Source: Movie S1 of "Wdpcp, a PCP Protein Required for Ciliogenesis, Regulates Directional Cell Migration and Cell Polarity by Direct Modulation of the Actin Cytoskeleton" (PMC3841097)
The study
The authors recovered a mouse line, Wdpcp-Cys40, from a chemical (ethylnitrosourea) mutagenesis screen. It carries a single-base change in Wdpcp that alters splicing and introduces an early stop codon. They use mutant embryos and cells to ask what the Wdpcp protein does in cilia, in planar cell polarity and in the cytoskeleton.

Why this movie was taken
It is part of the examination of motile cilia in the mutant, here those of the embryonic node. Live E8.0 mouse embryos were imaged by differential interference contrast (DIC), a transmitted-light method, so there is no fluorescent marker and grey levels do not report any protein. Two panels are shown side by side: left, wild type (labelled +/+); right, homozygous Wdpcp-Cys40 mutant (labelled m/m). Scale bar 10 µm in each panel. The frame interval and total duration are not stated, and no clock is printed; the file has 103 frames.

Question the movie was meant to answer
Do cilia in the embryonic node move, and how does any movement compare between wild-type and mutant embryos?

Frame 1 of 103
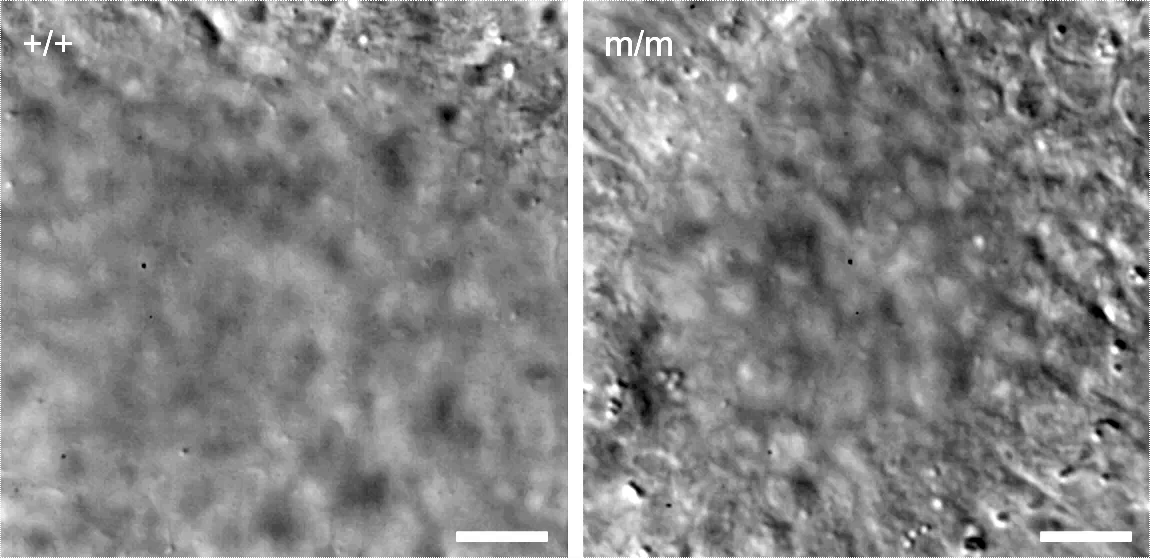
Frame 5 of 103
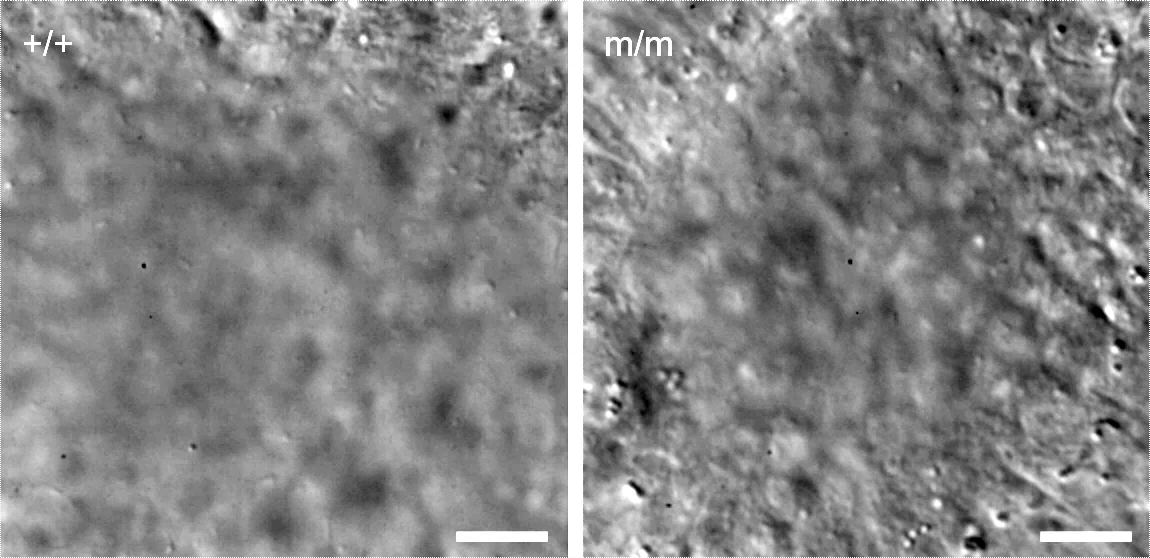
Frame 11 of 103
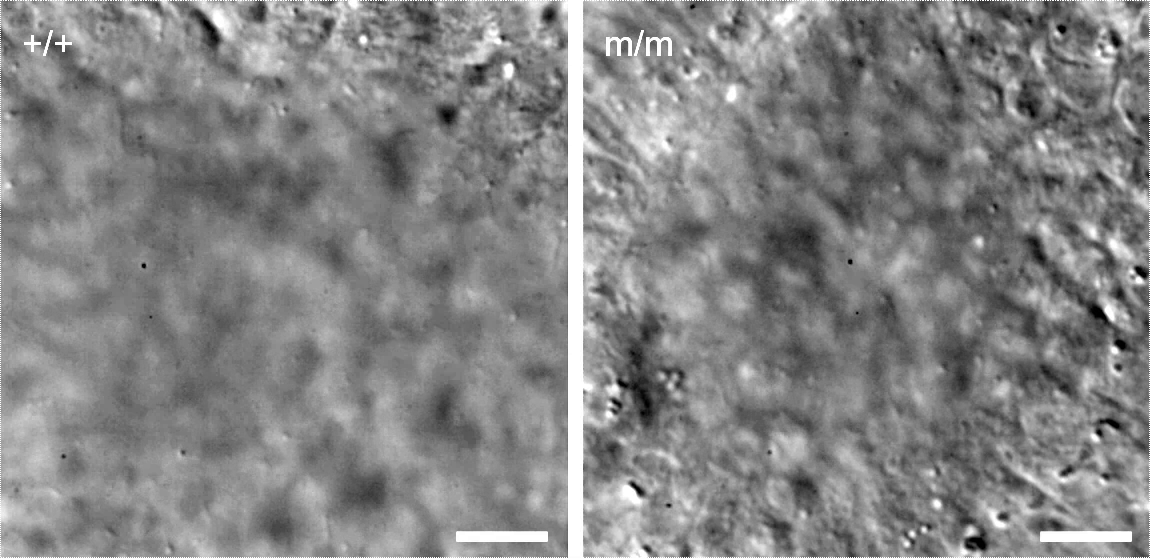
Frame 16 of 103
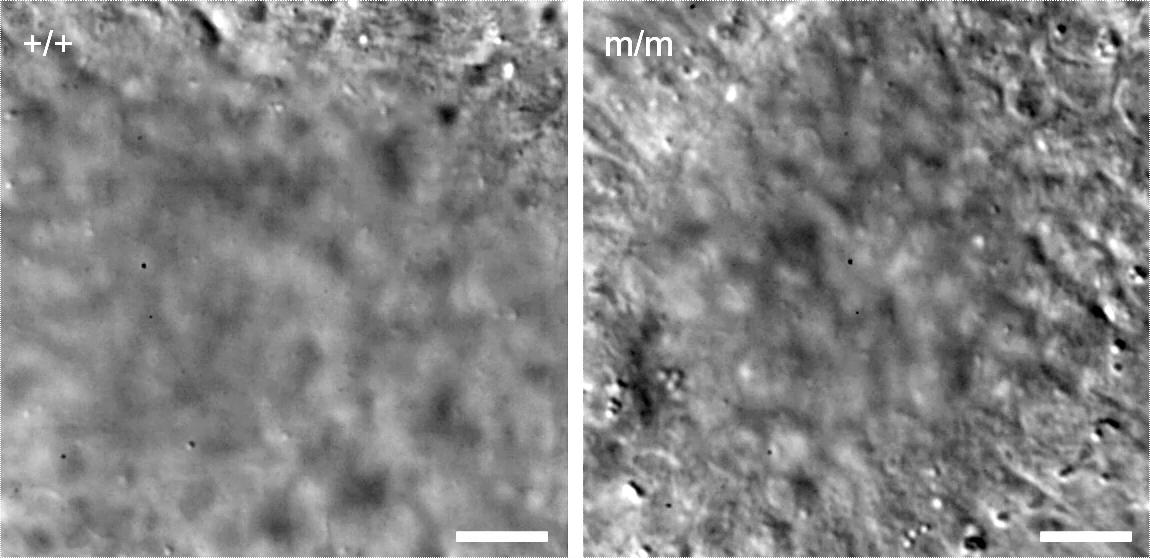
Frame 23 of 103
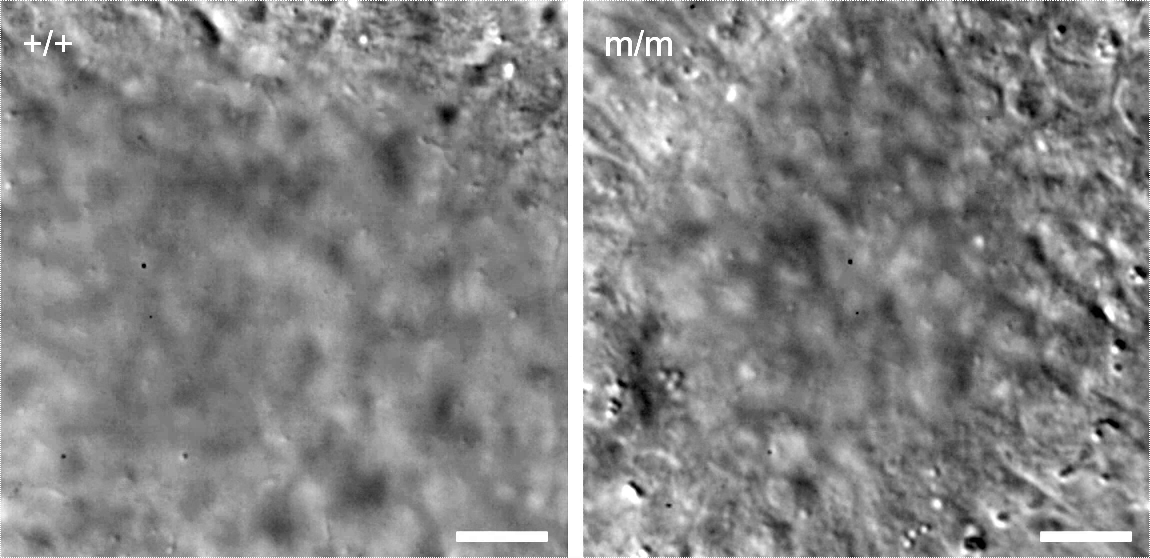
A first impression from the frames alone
A particle loops while advancing, giving an estimate of transport per beat that needs no clock. The speck repeatedly reverses on curved paths of about 1-2.5 µm and also moves nearly 4 µm toward one side of the displayed field by frame 87. Over roughly six loops that is about 0.6-0.7 µm of net movement per loop. A particle stirred by a tilted rotating cilium should move this way, going round with the cilium and gaining a little ground each turn. The ratio of drift to loop is independent of frame interval, so it could compare flow efficiency between genotypes in movies without a clock. One particle, which also changes depth, cannot separate ciliary flow from bulk drift, and the left-right axis is unmarked.

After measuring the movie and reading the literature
Speck loops near cilia, but drifts unevenly
One tiny particle in a normal mouse node wobbles at about the pace of the nearest beating cilium and ends up nearly 4 µm away, but it gains almost nothing in its first two cycles and other particles in the same pit appear to drift the opposite way, so its gain per turn does not measure how well the node pumps fluid.

Nodal cilia rotate and drive fluid across the mouse node. The first reader proposed that one speck in the wild-type pit loops with a cilium and gains a fixed step per turn, giving a measure of pumping that needs no clock. What would settle this is missing: particle height, embryo axes, frame rate, immotile cilia and more near-floor particles. All loop evidence comes from one particle.

The speck is real. It can be followed through 103 frames while the tissue shifts no more than 0.14 px, and it lies 3.8 µm from its start at frame 87. Its steps are correlated and recur at 12-13 frames, unlike simple diffusion.

Does a cilium stir it? Partly supported. Its sideways rhythm matches the nearest detectable cilium, and the two hold phase for frames 1-45. This survives removing every pixel the speck touched, ranking second of 122 sites. But that covers three to four cycles, distant sites of similar rhythm score nearly as high, the match falls to 38th of 122 over frames 4-66, and up-down motion never singles out this cilium. Surrogates also failed to do so. The path turns mostly counterclockwise, like this cilium, but only one of three spans contains loops of one clear sense. Stirring by some combination of nearby cilia is about 65% likely; by the nearest alone, about 35%.

The efficiency claim fails. Gains per cycle are 0.17, 0.32, 1.34, 1.84, 0.92 and 1.52 µm: two of six near zero, then drift. Early cycles are thin strokes rather than loops. Other particles disagree in direction. Unguided tracking and kymographs show five fainter objects across the middle moving right. Two of these passed a shuffled-frame check of filter response; two were weak and unchecked, and one was lost by the second tracker. The speck and one other, less certain object move left. Direction and size of drift thus appear to depend on place, and perhaps depth. Recirculation, a local vortex or a brief tether all remain possible.

The mutant panel offered no secure free particle, and neither of the two other movies opened shows a node.

The source paper cites effective nodal flow as unpublished data and, in the passages and figures examined, measures no particles. The behaviour is known: models of the mouse node predict loopy drift above cilia with return flow higher up, and an artificial node shows a loop per rotation and plots loop-averaged displacement. What remains is one uneven live example and a caution against reading efficiency from one particle.

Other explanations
1. Drift per loop measures node pumping efficiency: about 5%. Against: this particle's gain varies about tenfold, and other particles go the other way. For: none tested; no genotype comparison was possible.
2. Net drift set by mean, return or in-plane vortex flow, separate from the local wobble: about 45% as the source of drift (compatible with the best explanation). For: opposed directions in one pit. Against: depth unknown, so not directly tested.
3. Tethered until about frame 33, then released: about 15%. For: little net drift over almost three cycles, thin strokes. Against: no tether seen.
4. Brownian motion adds to the path: likely, but does not give correlated, oscillating steps.
5. Stage, codec or depth artefact as the main cause: under 3%. DIC lobes do change with depth, so part of the sub-µm path may be optical.

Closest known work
NEAREST: PMC13267319 (opened), artificial node. Same: particles near a cilium make one loop per rotation while drifting ('loopy drift'), loop-averaged displacement is plotted, and flow reverses with height; it notes that random phases in the mouse node may make loops less regular. Differs: magnetic cilia, many particles.
PMC4980428 (opened): says mouse-node models give leftward 'loopy drift' just above cilia, with recirculation rightward higher up (Smith et al. 2007, 2008, originals not opened).
PMC6124027 (opened): effective transport only close to cilia; cites rotation near cilia and rightward drift far away.
PMC3866868 and PMC2814853 (opened): tilt and leftward flow background.
LEFT AS NEW: only that one native particle in one live wild-type node seems to do this, unevenly.

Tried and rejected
Locking over frames 4-66, locking in y, and surrogates did not single out the nearest cilium. Guided-tracker endpoints are not evidence: shuffled frames gave similar ones, and reversed polarity too. Shuffled controls were run on 3 particles: filter response clearly favours 2 (P2, P5: median 7.3-7.7 against 0.9-3.1), while for P7 it is less distinct (6.6 against 4.6; 10th percentile 4.4 against 0.3). P3 and P4 have weak stretches (minimum response 0.4 and -0.7) and no shuffled control. P6 went right in the unguided track but the guided tracker lost it. Their smaller oscillation comes from a smoothness-penalised tracker, so may be understated; pixel rounding alone does not explain it (0.637 against 0.634 µm for the speck). First rotation-sense script failed and was replaced. That score is counterclockwise in 13 of 17 wild-type and 14 of 15 mutant hand-chosen sites, some scores near zero. Genotype comparison: not possible.

